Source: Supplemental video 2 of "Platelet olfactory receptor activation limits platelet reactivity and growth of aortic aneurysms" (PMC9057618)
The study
The authors examine the olfactory receptor OR2L13 in human and mouse platelets, and test whether odorant compounds acting on it, such as (–) carvone, alter platelet behaviour under chemical and mechanical stimulation.

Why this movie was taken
It belongs to a microfluidic assay of thrombus formation at high shear. Healthy human blood loaded with calcein green (green, fluorescent label of the blood's cells, used to measure adherent thrombus area) is perfused through a collagen I-coated channel at 40 dyn/cm². Blood was pretreated for 30 min with vehicle (0.25% DMSO) or 300 µM (–) carvone. Single panel, no labels, clock or scale bar; 20x objective. The legend gives one image every 6 s for 180 s. The assay is identified from the images; file order suggests the second of its two movies, (–) carvone, but which treatment is shown is unsure.

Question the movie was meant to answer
How does the green signal on the collagen surface change during perfusion, in amount, size and distribution?

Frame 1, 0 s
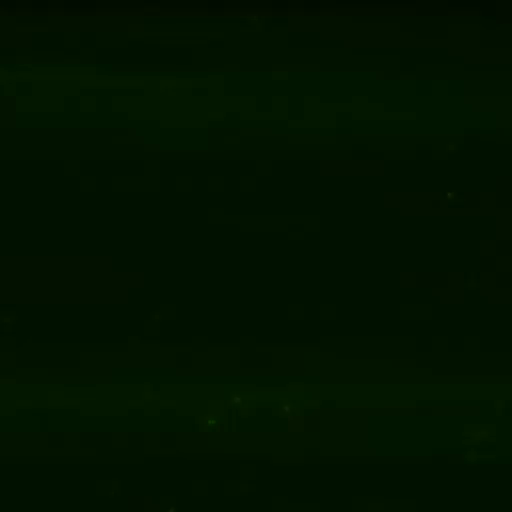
The system is a model of a damaged artery: human blood, its cells loaded with calcein, is driven at 40 dyn/cm² across collagen I, the matrix platelets meet when endothelium is lost. From other work, plasma von Willebrand factor binds the collagen and unfolds under such shear, and platelet GPIb catches on it, slowing the cells. Collagen then signals through GPVI, with α2β1 helping to hold the cell. Calcium rises, ADP and thromboxane are released, and activated αIIbβ3 bridges platelets through fibrinogen and von Willebrand factor, so single cells become aggregates. The experiment asks whether (–) carvone, acting on OR2L13, changes this sequence; olfactory receptors classically raise cAMP, which restrains platelets, so that is one plausible route. Which treatment is shown here is uncertain.

At the start, the collagen is almost bare. Only a handful of faint calcein points stand out, isolated and far apart, probably single platelets or very small clusters that have just been captured or are passing; one frame cannot tell which. The weak, broad bands lying along one axis may be labelled cells streaming out of focus, although compression makes them hard to interpret. No thrombus is established, so this frame is the baseline for later adhesion and growth.

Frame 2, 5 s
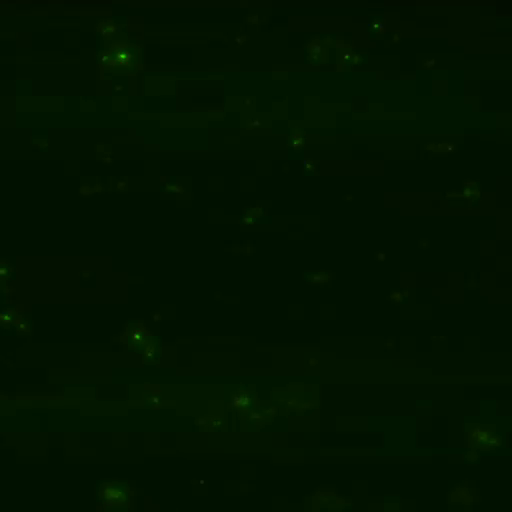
Platelets are now being captured on the collagen, but their first hold is loose and some probably still slide with the flow. Of the three faint points near the lower edge in the first frame, two reappear about one cell width farther along a shared axis and the third is gone, while faint points elsewhere, including one at a side margin, have not moved. That settles part of the earlier doubt: freely streaming cells would have been swept away, so these are tethered, some firmly and some slowly translocating, as GPIb–von Willebrand factor bonds would allow. One of the shifted sites is now much brighter and broader, which fits added platelets, though sharper focus could contribute. Many new calcein foci have appeared between them, mostly as separate dots, pairs and small patches.

Underneath, GPIb–von Willebrand factor capture is probably giving way to GPVI signalling and αIIbβ3-mediated holding. The larger, blurred patches could be small aggregates or leukocytes, because calcein labels both. More than 99% of the collagen remains uncovered, so this is scattered initiation. Without a control recording, it says nothing yet about (–) carvone.

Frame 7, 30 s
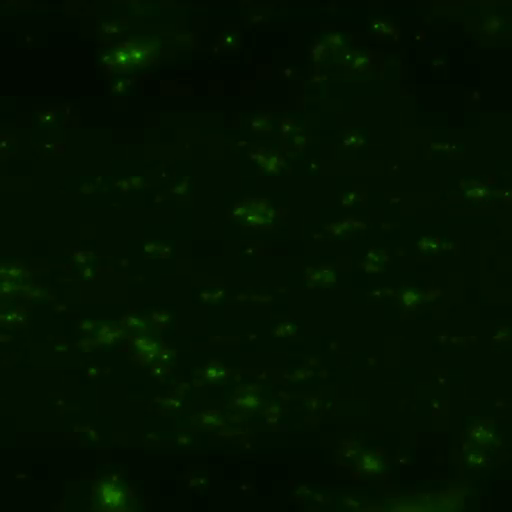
Platelet capture is now joined by aggregate growth: cells keep landing on bare collagen while held sites recruit neighbours. The central site broadens from a small point at 5 s into a patch with several calcein puncta, and the brightest upper site gains a second bright focus by about 15 s, then holds it. New foci keep appearing through 30 s, and many clusters lengthen along one axis, probably that of flow.

Attachment is not uniformly firm. In the lower-left group, one bright cell disappears by 10 s while its neighbour stays, and a multi-part cluster then builds there. The lost cell probably detached or rolled away, so the earlier reading of firm hold does not apply to every site.

Growth at held sites fits αIIbβ3 bridging, probably reinforced by ADP and thromboxane, though calcein shows cell accumulation rather than activation. Aggregates remain small and separate, with most collagen uncovered.

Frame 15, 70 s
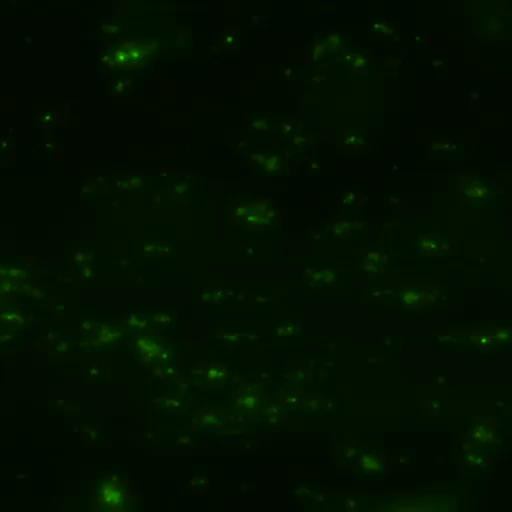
Thrombus build-up has almost stopped: the aggregates laid down by 30 s are being held rather than enlarged, and only a few sites gain cells. Covered area stays near 2% from 30 to 70 s, after rising in every earlier interval. The central patch, the upper pair and the large lower-left cluster keep nearly the same footprint and brightness for 40 s, so their bonds, probably αIIbβ3 bridges plus collagen receptors, withstand whatever shear is acting.

A little capture continues. A bright cell lands on a faint strand near the right margin by 35 s and stays, while small foci are added to faint rows below the centre. Loss continues too: a dot beside the right-hand aggregate is gone by 35 s.

The stop is abrupt and covers the whole field, affecting first capture on bare collagen as well as recruitment to held cells. Weak ADP/thromboxane recruitment or raised cAMP would mainly slow the second step and need not begin at one moment, so a drop in cell delivery, such as a pause in perfusion, is at least as likely. Successive images near 60 s are almost identical, so repeated images are also possible. This does not identify the treatment.

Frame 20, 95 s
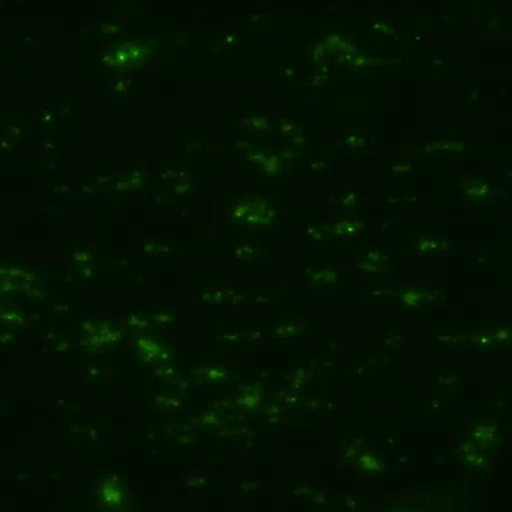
Platelet recruitment has picked up again, so the slowdown noted at 70 s was a lull rather than a plateau. Little changes until 75 s. A bright cell then lands on the faint aggregate right of centre by 80 s and stays, and a neighbouring cluster forms by 85 s. Just below the central patch, a lone cell gains a partner by 85 s and is a small multi-cell cluster by 90 s.

Small or recent sites gain most, but not exclusively. The upper-right arc extends to the adjacent pair, and the broad lower-left cluster fills in. The central patch also gains a bright cell at one end by 90 s, whereas the upper-left pair and the aggregate at the lower-left edge barely change. Held cells probably offer active αIIbβ3 and von Willebrand factor to passing platelets, with local ADP and thromboxane lowering the threshold for joining. Coverage rises only from about 2% to 3%, through many small clusters, with most collagen still bare.

Capture on bare collagen and growth of aggregates restart together across the field within about 10 s, which fits renewed cell delivery better than a slow build-up of agonist. Signalling is evidently not blocked, though partial restraint by raised cAMP remains possible; the treatment is still unresolved.

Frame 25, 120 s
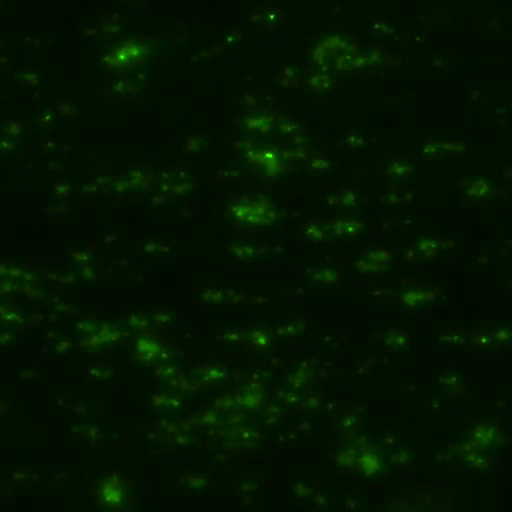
Platelet accumulation continues and spreads across more sites, roughly doubling the covered area since 95 s, from about 3% to 6%. The upper-right arc reaches farther along the probable flow axis by 115 s, the compact cluster right of centre lengthens the same way, and the lower-central group becomes a denser network. Flanking clusters build beside the lower-right aggregate by 110 s. The central patch brightens by about three quarters within nearly the same outline, so cells are probably being stacked onto it, while the bright aggregate at the lower-left edge scarcely changes. Lone held cells keep their brightness, so this is local accumulation.

Fresh capture adds to this: a bright cell lands near the upper edge by 100 s, creeps about one cell width along the probable flow axis by 110 s and then stops. This looks like translocation on GPIb–von Willebrand factor bonds ending in integrin arrest, and its direction is probably downstream. Another cell joins a faint row below centre by 115 s. The intense focus above the central patch appears only at 120 s, so its hold is untested; such bright foci may be heavily loaded platelets or leukocytes.

Held platelets probably catch cells in their slowed, agonist-rich wake through von Willebrand factor and αIIbβ3, although collagen fibre alignment could also give streamwise growth. Recruitment persists, but much collagen remains bare and the treatment unresolved.

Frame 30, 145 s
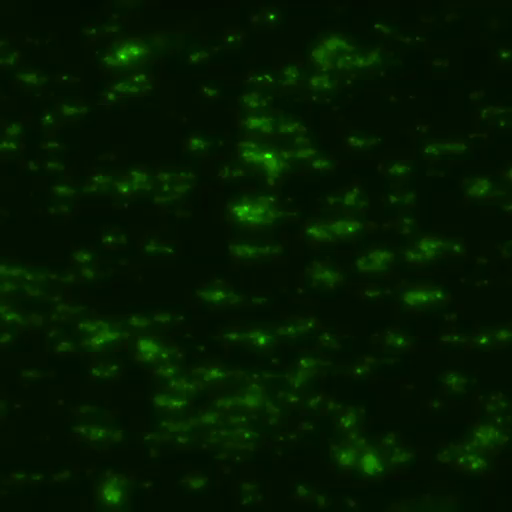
Aggregates are now joining up: platelets fill the gaps between neighbouring clusters, turning rows of separate foci into continuous strands, and covered area rises from about 6% to 10%. The two clusters right of centre become one elongated aggregate by 140 s, and the row below the central patch closes into a band by about 135 s. The compact right-hand aggregate lengthens after 135 s at one end only, its other end staying put. Across the field, about three times as much new signal is added on that side of existing aggregates as on the opposite side. It is also the side toward which the newly landed cell near the upper edge crept earlier, so it is probably downstream, which supports wake capture over fibre alignment alone.

The intense focus above the central patch stays throughout, so that cell is firmly held, and a short tail grows from its cluster by 130 s. New cells still land on bare collagen, including one near the upper-right margin by 135 s that remains. The central patch keeps its outline but goes on brightening, as expected if it thickens, while the bright aggregate at the lower-left edge changes little.

Bridging through αIIbβ3, with von Willebrand factor and fibrinogen, probably links the clusters. Adhesion and recruitment clearly still work, but without a control recording any partial inhibition cannot be judged.

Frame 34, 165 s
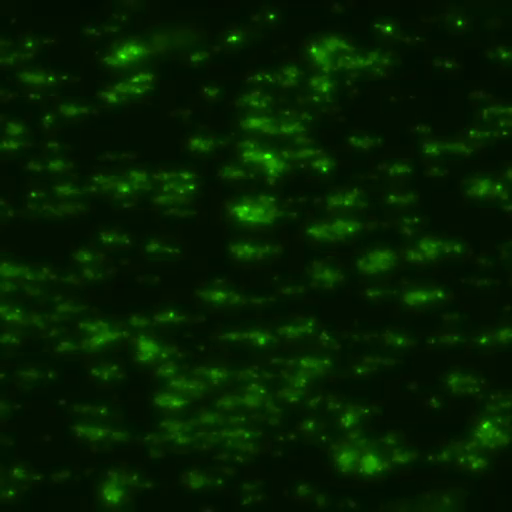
Platelet accumulation is speeding up, through both fresh capture and the joining of clusters: covered area nearly doubles in 20 s, from about 10% to 19%, with no sign of a plateau. Bright cells join the downstream end of the left-central cluster and the small aggregate beside the intense focus by 150 s, and the aggregate near the right margin by about the same time; all remain. One also lodges on the presumed upstream edge of the upper-right arc by 155 s, so wake capture cannot explain every addition; exposed edges catch cells too.

The two clusters above the intense focus merge by 165 s, probably through αIIbβ3 bridging. Near the upper edge, two bright cells appear by 160 s and hold. By contrast, three bright points line up near the upper-left margin at 155 s, but only the most upstream is left at 160 s, as expected if some GPIb–von Willebrand factor tethers release before integrins secure the cell.

The central patch keeps its outline but gains about a fifth in total signal, so it probably still thickens while growth elsewhere goes mainly into coverage. More captured cells offer more surface for capture, which may explain the acceleration. Whether (–) carvone is present remains unresolved.

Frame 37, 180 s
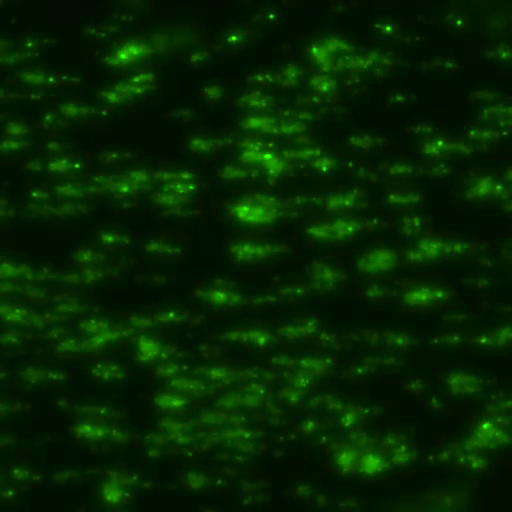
Platelets are still being recruited when the recording ends, so thrombus formation has not reached a plateau by 180 s; covered area climbs from about 19% to 26% in the last 15 s. A faint site on open collagen below the upper-right arc becomes a small cluster by 170–175 s and stays, and scattered cells right of centre gather into a compact group by 175 s. Downstream capture continues: a cell settles just beyond the elongated aggregate right of centre by 175 s, and foci fill the gap between the central patch and its neighbour. The bright cell on the right-hand strand appears only at 180 s, so its hold is untested.

Over three minutes, almost bare collagen has become a field of many streamwise aggregates, several joined. The oldest ones lengthened little but differ in depth: the central patch is about three times as bright as at 30 s, probably through stacking of cells, whereas the aggregate at the lower-left edge hardly brightened. GPIb capture, collagen signalling and αIIbβ3 bridging therefore probably all still operate. Patchy coverage could reflect restraint by raised cAMP, but also uneven collagen or donor variation. Only a recording of the other treatment could show whether (–) carvone reduced accumulation.

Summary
Flowing platelets build thrombi on exposed collagen by capture, firm adhesion and recruitment. From other work, GPIb catches collagen-bound von Willebrand factor, GPVI signals activation with support from α2β1 (PMC6600290), and αIIbβ3 links platelets while ADP and thromboxane recruit more. Calcein shows only where labelled cells accumulate, so these molecular steps are inferred.

Here the collagen began almost bare at 0 s. Scattered cells were held by 5 s, some probably still sliding, and separate small aggregates formed by 30 s, though some cells were lost. Build-up then almost stopped across the whole field until about 75 s, while most aggregates stayed attached. Recruitment resumed everywhere within about 10 s, mainly at small or recent sites (75–95 s), then increasingly along the probable flow axis. By 145 s neighbouring clusters had joined into strands, and fresh capture continued on open collagen. At 180 s aggregates were numerous and often streamwise, yet gaps remained and growth had not plateaued. Adhesion and aggregation therefore both operated, whichever treatment is shown.

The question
The calcein-labelled area increases strongly: about 0% at 0 s, 2% at 30 and 70 s, 3% at 95 s, 6% at 120 s, 10% at 145 s and 26% at 180 s. The exact values depend on the brightness cut-off and include out-of-focus light late on, but the order and the acceleration do not. After the lull the area doubles about every 25 s. Aggregates grow by lengthening, merging and, at some sites, brightening within a nearly fixed outline. Their distribution changes from isolated foci to aligned strands separated by bare collagen. Lone held cells keep their brightness throughout, which argues against a general brightness change as the cause.

The movie answers this descriptive question clearly, although the dim, compressed first frame may understate the baseline. It does not show whether (–) carvone alters accumulation. The two flow movies posted with the paper are the same recording, so file order does not identify the treatment and there is no control to compare.

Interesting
First, accumulation came in phases: early capture, a 45 s lull, then accelerating growth. The lull started and ended abruptly across the field and affected first capture as well as aggregate growth, so an interruption in cell delivery is more likely than a slow second wave of ADP or thromboxane; near-identical images around 60 s leave repeated images possible. I am confident of the pattern but not the cause. Replicate area curves with measured flow, with and without P2Y12 blockade or aspirin, would test it.

Second, early aggregates diverged. The central patch kept its length but became about three times as bright between 30 and 180 s, whereas the aggregate at the lower-left edge brightened only by about a third. Shear may limit sideways spread while passing platelets stack on reactive surfaces; other surfaces may recruit poorly. I am confident of the difference, less so that brightness means height. Confocal stacks with P-selectin and activated-αIIbβ3 labels would separate these possibilities.

Third, aggregates extended preferentially toward one side: between 120 and 145 s about three times as much was added there as on the opposite side. A newly landed cell crept the same way, by about one cell width, before stopping, so that side is probably downstream. Capture in a wake is plausible, but aligned collagen could contribute, and some cells also lodged at upstream edges. I am confident of the asymmetry, less so of its cause. Collagen imaging, flow reversal and von Willebrand factor blockade would discriminate.

